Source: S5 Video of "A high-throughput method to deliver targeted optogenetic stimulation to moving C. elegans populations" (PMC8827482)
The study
The authors built an instrument that tracks many Caenorhabditis elegans crawling on an agar plate and projects light onto chosen body parts of each one in real time. They use it to study how worms respond to signals from touch neurons.

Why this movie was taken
It shows examples of one condition, light on head and tail together; companion movies show no light, tail only and head only. Day 2 adults (strain AML470) express the red-light-gated channel Chrimson in the six gentle touch neurons. Red light (80 uW/mm2) is given for 1 s as 0.5-mm spots centred on the tips of head and tail; red circles mark it. Twenty randomly selected stimulation events are shown in numbered panels, each centred on its worm, so a worm can be moving without leaving its panel. Worms are imaged in infrared dark field at 30 frames per second. Green line: computed centreline; green dot: head. Yellow square: the example event plotted in the paper. The red clock runs from -8.000 to 8.033, apparently seconds from light onset. Scale not stated.

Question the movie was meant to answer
How, if at all, does each worm's movement change when head and tail are lit together?

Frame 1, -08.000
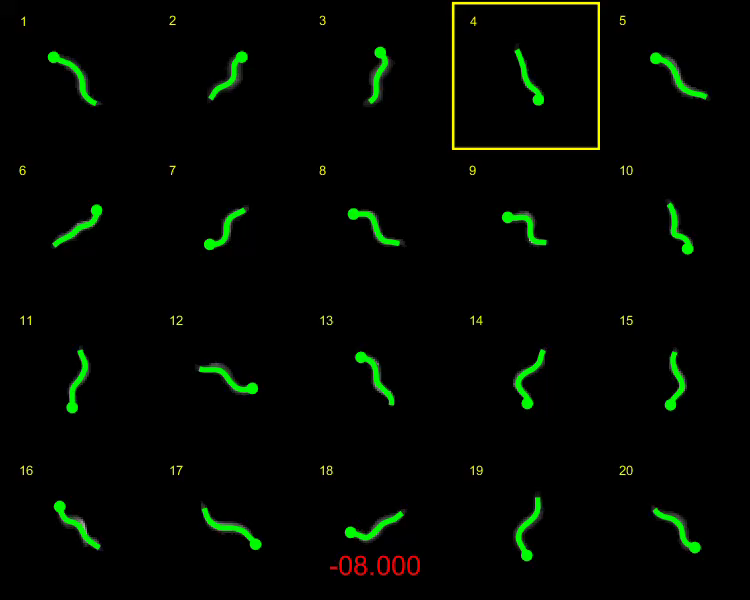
Each worm is an adult whose gentle-touch circuit can be switched on with red light. Six touch receptor neurons run along the body. From other work, the anterior cells (ALML, ALMR, AVM) drive reversal through command interneurons such as AVD and AVA, while the posterior PLM pair promotes forward movement through PVC and AVB; PVM contributes little on its own. The interneurons select between motor neuron classes that send bending waves tailward for forward crawling or headward for backing up. Chrimson, a light-gated cation channel, lets light depolarise these neurons without mechanical force. Spots at the two tips should probably catch the anterior processes of ALM and AVM in the head and the PLM cells in the tail, giving the circuit opposing commands at once: will a worm reverse, speed up, pause or carry on?

Eight seconds before onset, no stimulus circles are present, so this is baseline. Most worms hold smooth S-shaped postures, with alternating dorsal and ventral bends as expected of crawling animals, while the worms in panels 4 and 6 are straighter. No worm is coiled or sharply folded as in an omega turn. One frame cannot show wave direction, so whether each is moving forward, backward or pausing remains open.

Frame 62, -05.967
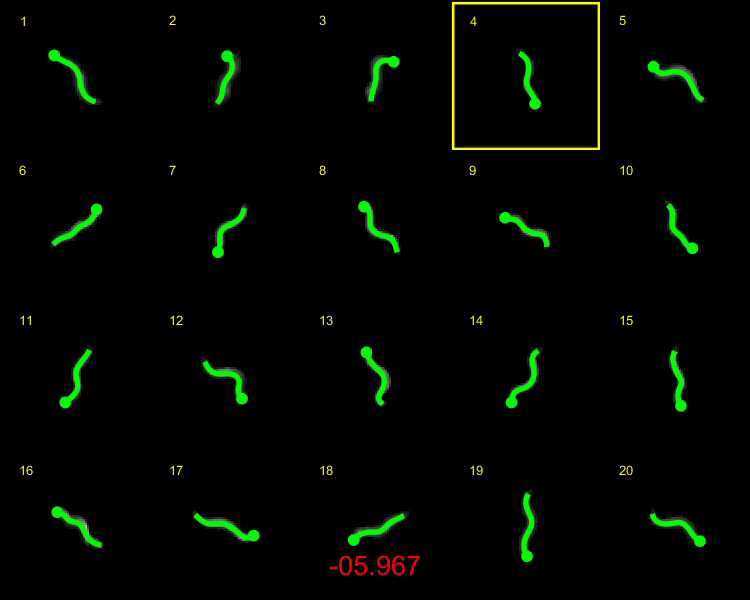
Most of these worms are crawling forward before any light, which settles the direction question the first frame left open. In worms 12, 14 and 20, the head swings to make a new bend, and bends then pass toward the tail. In worm 14, a bend born behind the head reaches midbody as the older, opposite bend moves into the tail. Half an undulation takes about 1 to 2 s in the livelier animals. The straighter worm 4 is also crawling forward, so its earlier shape was just a phase of the wave.

Underneath, B-type motor neurons probably drive each bend, with AVB supporting them and stretch feedback passing the bend backward, as other work indicates. Worm 13 is the exception: a bend starts in its tail and travels past midbody toward the head, so it is backing up with no light, probably through AVA and A-type motor neurons, unless the tracker has swapped its ends.

Activity varies: worms 1 and 6 barely change posture, worm 16 moves mainly its anterior body, and worm 15 starts slowly. Worms 1 and 6 are probably pausing or very slow. No omega turn appears, and any response must be judged against each worm's own baseline.

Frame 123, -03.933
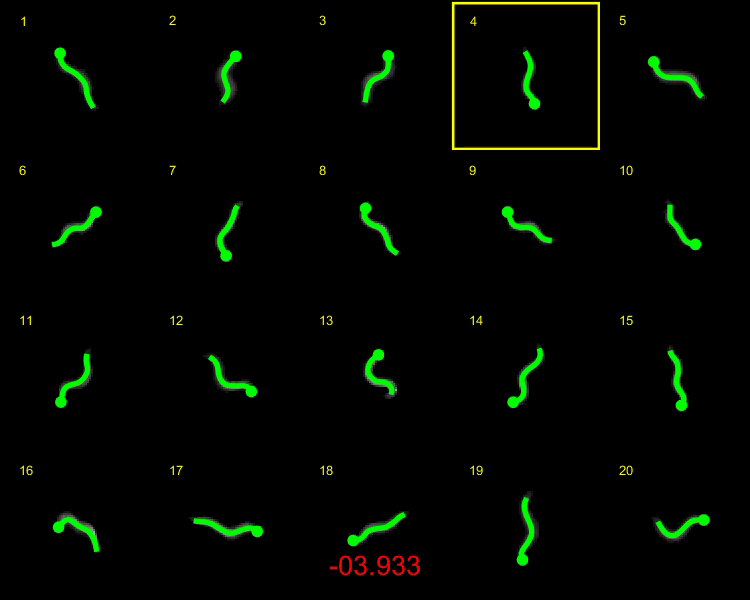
Worm 13 keeps backing up without any stimulus: a bend at midbody travels to the head, and the opposite bend, first seen near the tail, follows it into the anterior body. Such spontaneous reversals are known from other work to involve AVA and A-type motor neurons, which have probably held this animal's circuit since the start of the movie. A sharply bent anterior body could precede a turn, but no omega turn is visible yet.

Most of the others still crawl forward. In worm 8 a bend forms at the head and passes beyond midbody while the next begins behind it. Worm 4 completes an undulation in a little over 2 s and worm 8 in about 3 s, so forward drive is stronger in worm 4. Worm 1 is slow rather than paused, its anterior bend shifting tailward. Worm 6 bends more, starting near its tail, and its shallow bends creep headward, so it may be starting to back up; worm 18 barely changes. A later reversal therefore cannot automatically be credited to touch neuron activation.

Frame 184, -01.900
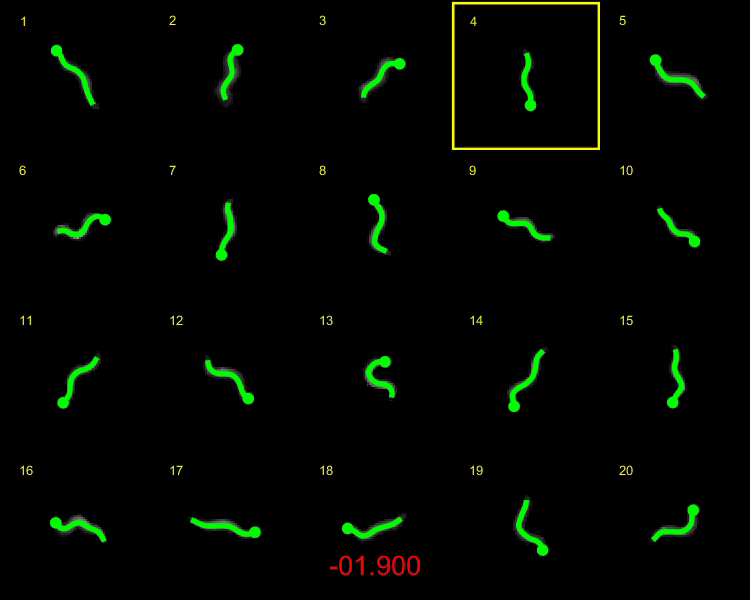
Worm 6 now appears to be backing up, a second reversal with no light delivered. A bend starts at its tail tip and moves forward, while an older, opposite bend travels from behind midbody almost to the head. Its nearly still phase has therefore given way to reversal, probably through A-type motor neurons with AVA, unless head and tail are misassigned. Worm 13 keeps a strong C-shaped anterior bend without closing into an omega turn; whether it is still reversing is unclear.

Forward crawling still dominates. In worms 7, 8 and 12, bends pass tailward as opposite ones form behind the head. Worm 19 makes an unusually deep head bend that spreads back into its body, probably steering it onto a new course. Worm 18 resumes slow forward waves, whereas worms 1 and 5 barely change. The animals will thus meet the light in different motor states, which may influence how they respond.

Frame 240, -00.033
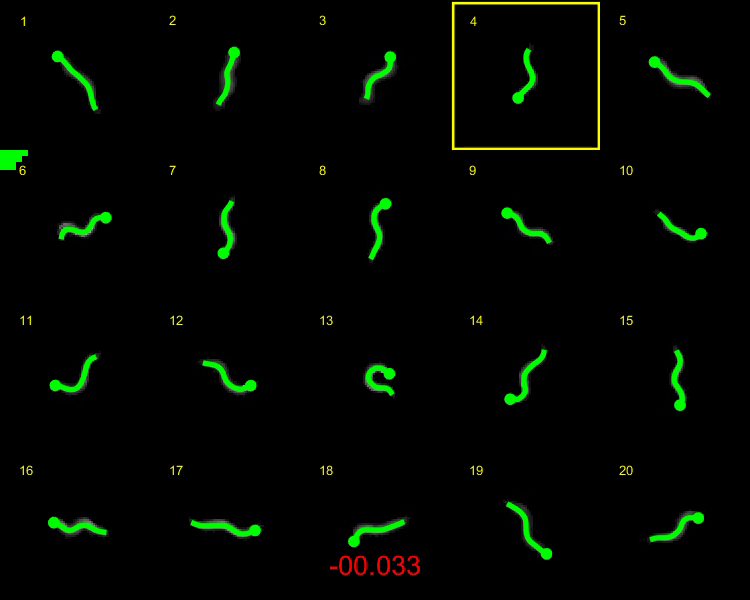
Worm 13 is curling into an omega-like turn, just before light is due. Its anterior bend deepens until the head curves back toward the tail, though they do not touch. After its earlier backing, this fits a spontaneous reversal-to-turn sequence; from other work, SMD and RIV neurons help drive such bends. Turning worms are also known to reverse less readily to touch neuron activation, because turning neurons inhibit the pathway upstream of AVA (PMC10617738), so its response may be weak.

Worm 3 starts to back up about 1 s before the light: a bend that began at its tail moves toward midbody while the older bends shift into its head. Probably AVA and A-type motor neurons have taken over here without touch neuron input, so its later backing cannot simply be credited to the stimulus. Worm 6 nearly holds its posture over the last second, so its own reversal is probably stalling.

Forward crawling persists elsewhere: bends pass tailward in worms 4, 8 and 15, with worm 15 livelier than at first. Worm 11 sweeps its head into a deep new bend, and worm 19's steering bend has moved back through its body. Worms 1, 5 and 17 change little. With no circles yet, this mixed motor state is each animal's final baseline.

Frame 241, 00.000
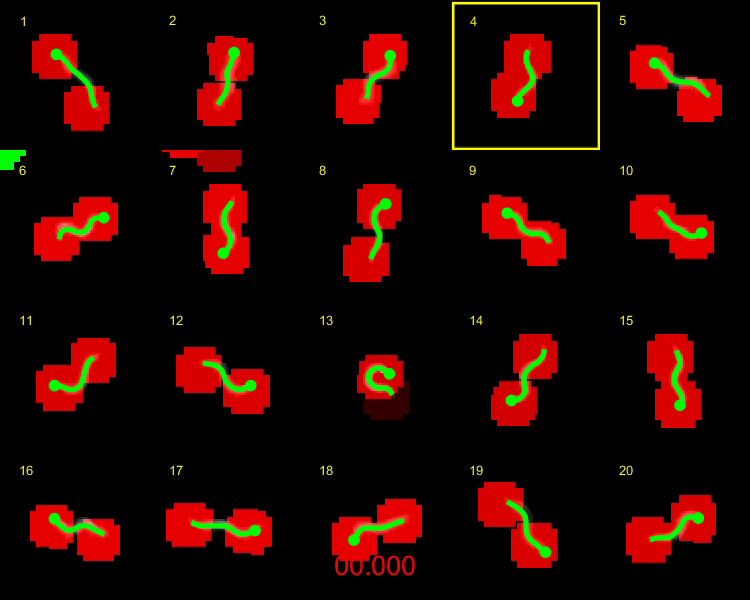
Light has just reached the touch neurons, and no worm has yet responded. Chrimson channels should be opening within milliseconds, letting in cations that depolarise the anterior cells and PLM together. From other work, these neurons drive AVD and PVC partly through gap junctions, but a change in crawling must still pass through motor neurons and muscle. Only 0.033 s has passed and every posture is essentially the same, so the conflict cannot yet be judged.

Spots now mark head and tail in each animal, and they cover far more than the tips. In most worms, including 4, 6, 7 and 12, they meet or overlap near midbody and leave almost no body dark, so they probably light long stretches of ALM and PLM processes. Worms 1 and 17 keep a narrow unlit midbody, about a tenth of the body. In curled worm 13, the head spot covers most of the body and the tail spot is drawn much dimmer, so its anterior and posterior neurons may not receive matched light.

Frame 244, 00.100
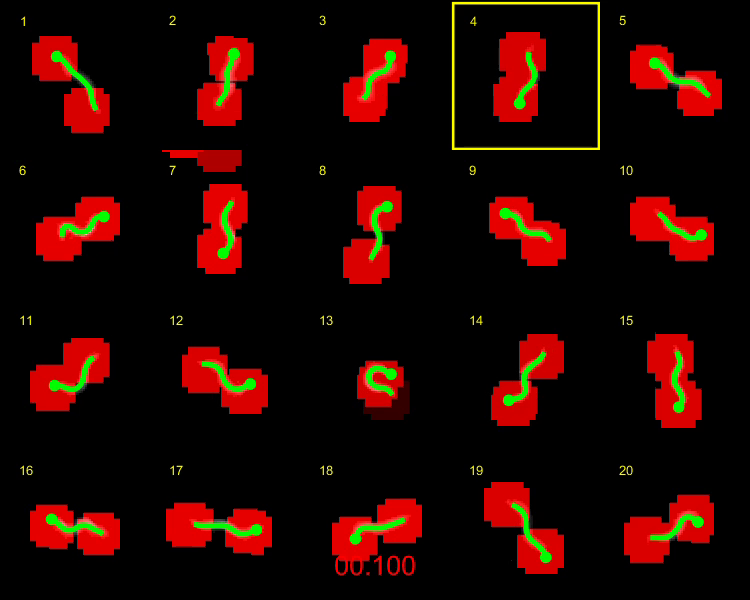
No worm has visibly changed its crawling after the first 0.1 s of light. Postures differ by no more than the small drift and frame-to-frame flicker of the traced body, and no bend has travelled far enough to show a reversal, pause or speed-up. Worm 13 stays curled, with head and tail still apart.

The touch neurons are probably already depolarised, since Chrimson opens far faster than this. The delay more likely lies downstream, where AVD/AVA and PVC/AVB must settle the opposing commands before A- or B-type motor neurons and muscle reshape the body. Touch responses in other work usually take a few tenths of a second to show as movement, so stillness here does not mean the two inputs cancel.

The spots shift in steps as they follow each animal and open or close small gaps at midbody, so the lit stretch of neurite probably varies from moment to moment.

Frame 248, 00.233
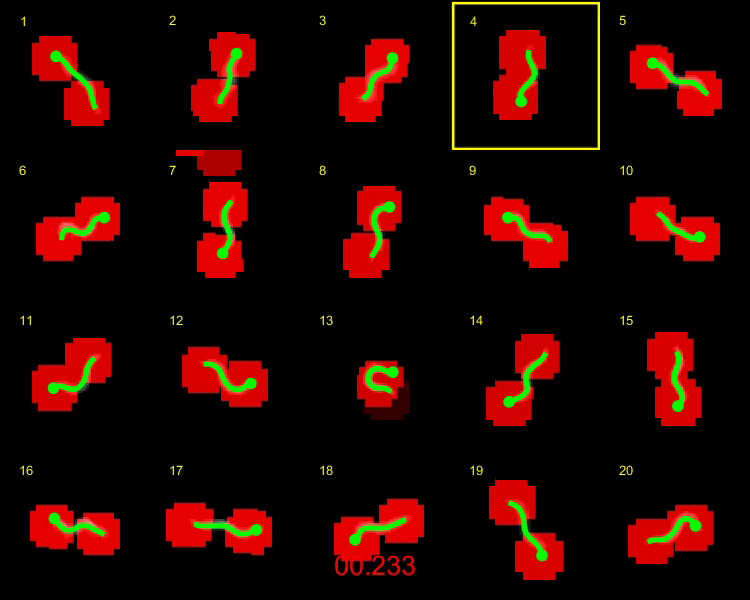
The motor circuits are still running the patterns they had before the light: by 0.23 s no worm has clearly reversed or paused in response. Worms 4 and 19, which were crawling forward, have moved their bends tailward by more than a tenth of the body since onset, so B-type drive is still delivering waves there. Worm 3, already backing before the light, keeps shifting its bends headward. In worms 2 and 10 the pattern edges headward by about a twentieth of the body, which is no larger than ordinary drift. Worm 13 keeps its curl.

The interval limits what can be read in the slower animals. At baseline the faster worms needed about 2 s per undulation, so 0.13 s is only about a fifteenth of a cycle, and a worm that kept crawling slowly and one that had just stopped would look nearly alike.

Probably the touch neurons are driving AVD and PVC together, while AVA and AVB have not yet shifted the balance between A- and B-type motor neurons. A delayed reversal and mutual cancellation of the two commands both remain possible.

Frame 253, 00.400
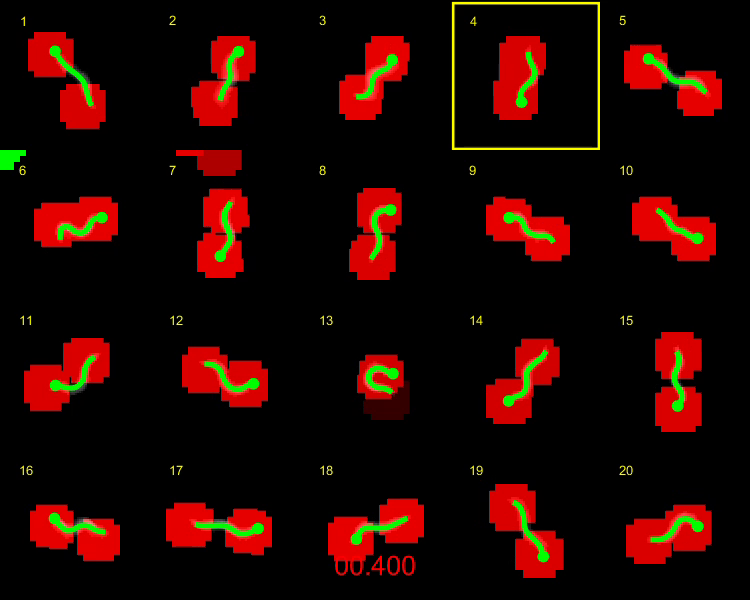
Forward drive is starting to fail in some worms, though none has yet clearly reversed in response to the light. Worm 4 stops advancing its bends tailward and worm 19 slows, while the shallow bends of worms 1, 2, 10 and 11 shift slightly headward as their heads straighten. Worm 3's tail tip turns outward and its bends move headward faster, extending the backing it began before the light.

Stalled forward waves and straightening heads would fit AVA beginning to recruit A-type motor neurons as B-type drive falls. The shifts remain small, so a pause or an ordinary head swing could look the same. Worm 20 shows the opposite behaviour: its head bend slides back along the body as the head swings out of its hook, so it is still crawling forward despite the same light.

Worm 6's bends barely move and worm 13 stays curled. The responses already look uneven, as expected if each circuit settles the opposing commands from its own starting state.

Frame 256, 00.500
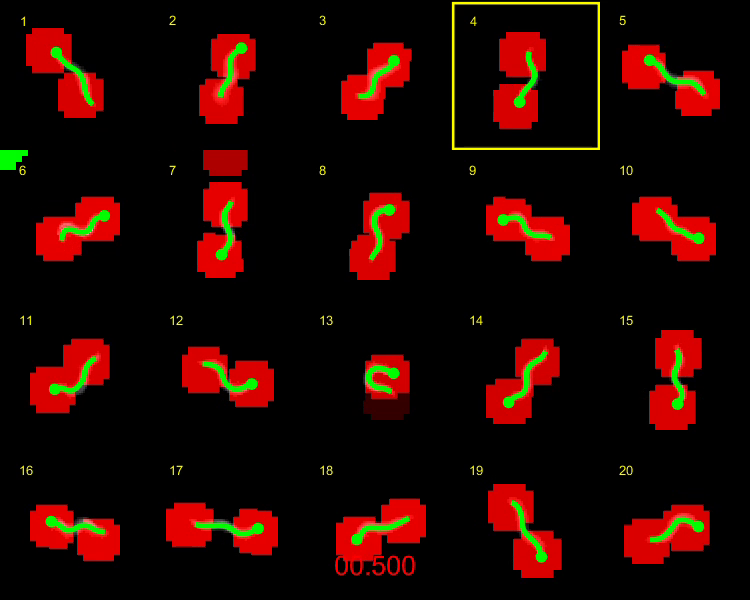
The anterior command is first becoming readable in worm 1: half a second into the light its shallow midbody bend has moved headward by about a tenth of the body, and its tail tip turns outward. This animal was nearly still before, so A-type motor neurons have probably begun to drive it backward. The shift is still small.

Elsewhere the changes are at the body ends. Worm 4 loses the small bend behind its head, leaving its anterior body straighter, and its bends start to edge headward after stalling. Worm 9 does the reverse: it bends its head further and its bends still slide tailward, as in continued forward crawling. Worm 20 also keeps its forward wave.

Worm 6's tail hook does not sharpen further, so its stalled backing has not clearly resumed. Worm 3 holds its tail angle while its bends barely advance. Worm 13 remains curled, with no sign that the light has interrupted its turn. The circuits are thus probably still turning opposing commands into muscle output, at different speeds in different worms.

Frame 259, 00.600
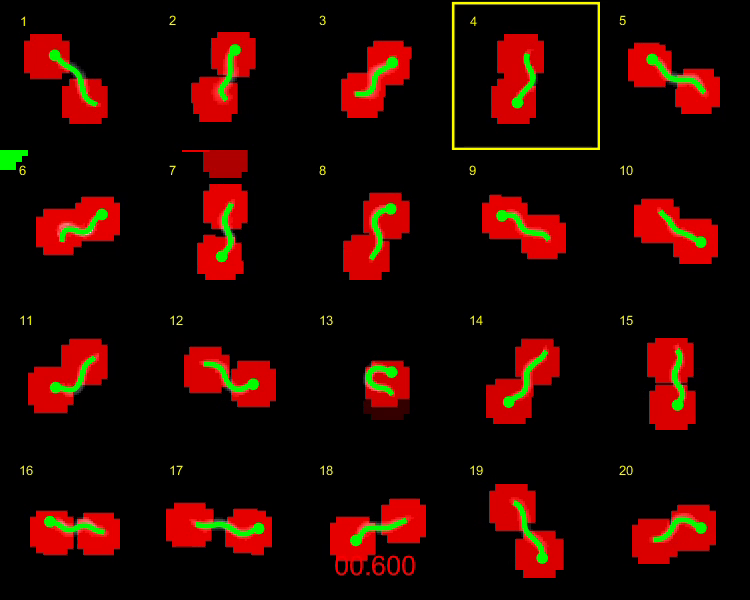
Worms 1 and 2 are now reversing: their bends have moved headward by about a fifth of the body since the light came on, well beyond the drift seen before it. Worm 1's outturned tail tip persists and deepens into a new bend. Worm 2's head straightens while its tail hooks; the hook appears within one frame, so the trace may simply have caught a tail already bent.

Other animals are turning the same way. In worm 9 the head bend partly unwinds while the tail tip turns into a new bend, reversing the forward shift of a moment ago. Worm 4 keeps its straighter anterior while its tail bends slightly more, and worm 10's head stays straightened.

Flattening at the head with bending at the tail is what AVA and A-type motor neurons would produce as they start waves from the tail, so the anterior command is probably winning in these animals even though PLM is lit too. Curled worm 13's tail tip turns slightly outward without opening the turn. Worms 14 and 15 hardly change and worm 20 keeps crawling forward, so the response is not uniform.

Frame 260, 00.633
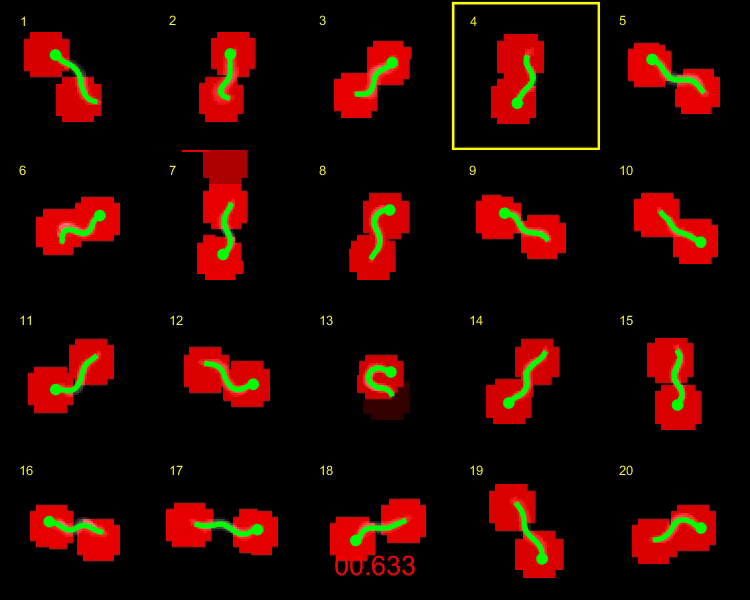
The reversals in worms 1 and 2 continue, although a single frame (0.033 s, about a sixtieth of an undulation at the faster baseline pace) adds little by itself. Worm 1's tail tip turns slightly more outward and worm 2's tail hook persists and looks a little sharper, each with a further small headward shift. Worm 9's head bend unwinds more, leaving its anterior body straighter; this extends its own trend from the earlier frames.

These signs remain consistent with AVA and A-type motor neurons starting bends at the tail while the forward pattern near the head collapses. In worm 9 that is still a guess until a bend travels headward. Worms 4, 10, 14 and 15 hold nearly the same posture, and worm 13 stays curled. The light is still on, so both touch inputs are probably still active.

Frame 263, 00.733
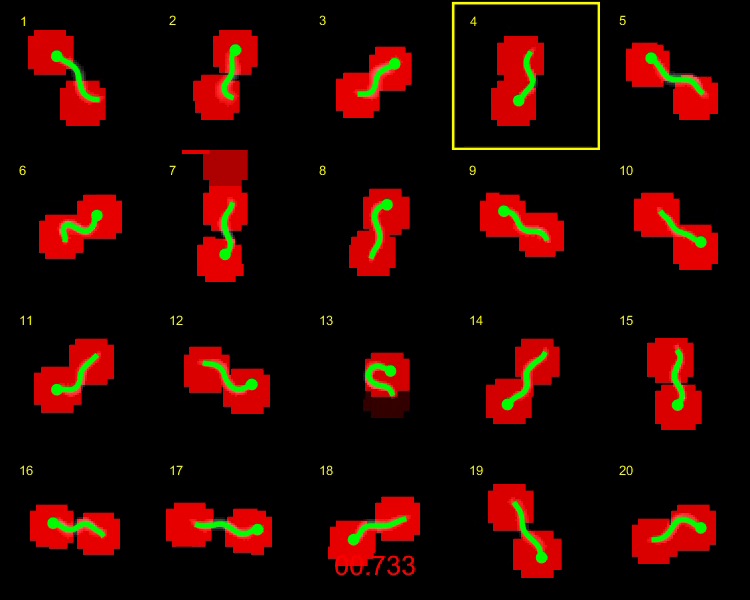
The reversal is spreading to more worms. Worm 4's tail tip turns into a new, opposite bend that persists, while its midbody bend moves headward by about a tenth of the body within 0.1 s, the first clear backing in this animal. Worms 7, 9 and 11 show smaller shifts the same way. Worm 1 has now carried its midbody bend more than a quarter of the body toward the head, so its reversal is beyond doubt.

Worm 6 rounds out the bend in front of its tail hook, and the next bend moves forward, as though its stalled backing were resuming. Because it was backing before the light, this is weaker evidence for a touch response.

At the front, worm 8 steadily unwinds its hooked head, whereas worms 1 and 9 bend a little more at the tail. Probably A-type motor neurons are starting bends from the rear as AVA gains over AVB, despite PLM also being lit.

Worms 14, 15 and 17 nearly hold their shapes, consistent with slowing, and worm 13 remains curled.

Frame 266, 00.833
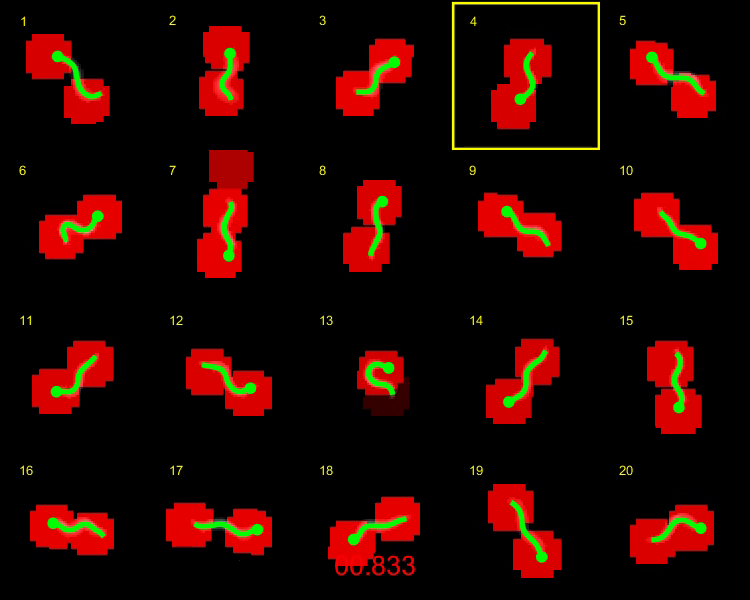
The anterior command is winning in a growing group of worms, although both touch inputs are still lit. Worm 4's midbody bend moves another tenth of the body closer to the head, continuing the shift seen at 0.73 s, so it is reversing. Worms 1 and 2 keep backing: worm 1 curls its tail further into the new bend, and worm 2's tail bend persists although its traced tip flickers. Worm 8 unwinds its hooked head until its front is nearly straight, and worm 7 does the same as its bends edge headward. Worm 9 deepens its tail bend as its anterior body flattens, and worm 11 also shifts slightly headward.

This is the pattern expected if AVA-driven A-type motor neurons start bends from the rear as B-type drive to the front fades. Head unwinding alone could be part of a head swing, but here it comes with headward travel behind it.

Worm 6 does not visibly advance its bends, leaving its resumed backing unconfirmed. Worms 14, 17 and 18 barely change, worm 20 is still slowly crawling forward, and worm 13 stays curled.

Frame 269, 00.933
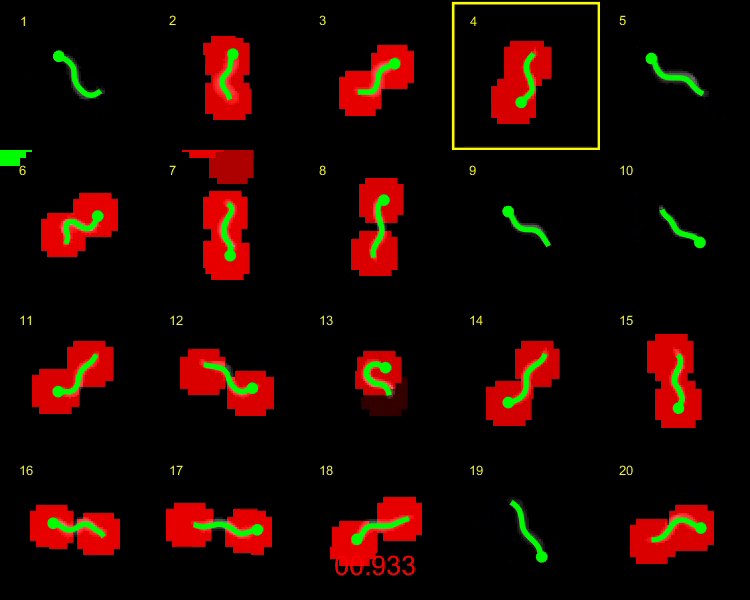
The first stimulated circuits are losing their light input: by 0.93 s the spots are gone from worms 1, 5, 9, 10 and 19, while the other fifteen stay lit. Chrimson is known to close within tens of milliseconds, so depolarising current in those five animals' touch neurons is probably just starting to decay. They keep the same postures in this first dark frame, which is too early to show any effect of light-off. AVA or AVB activity could also outlast the input.

Reversal is by now established in several worms. In worm 4, still lit, the midbody bend rounds and edges nearer the head, as expected if AVA is recruiting A-type motor neurons. Worms 7 and 8 turn their tail tips slightly into new bends while their older bends shift headward, which fits waves starting at the rear after their heads unwound. Worm 9 has moved the same way.

Worms 14, 16 and 17 barely change, worm 12 has shifted only slightly headward, worm 20 creeps forward and worm 13 remains curled. The two commands have therefore been settled differently from animal to animal.

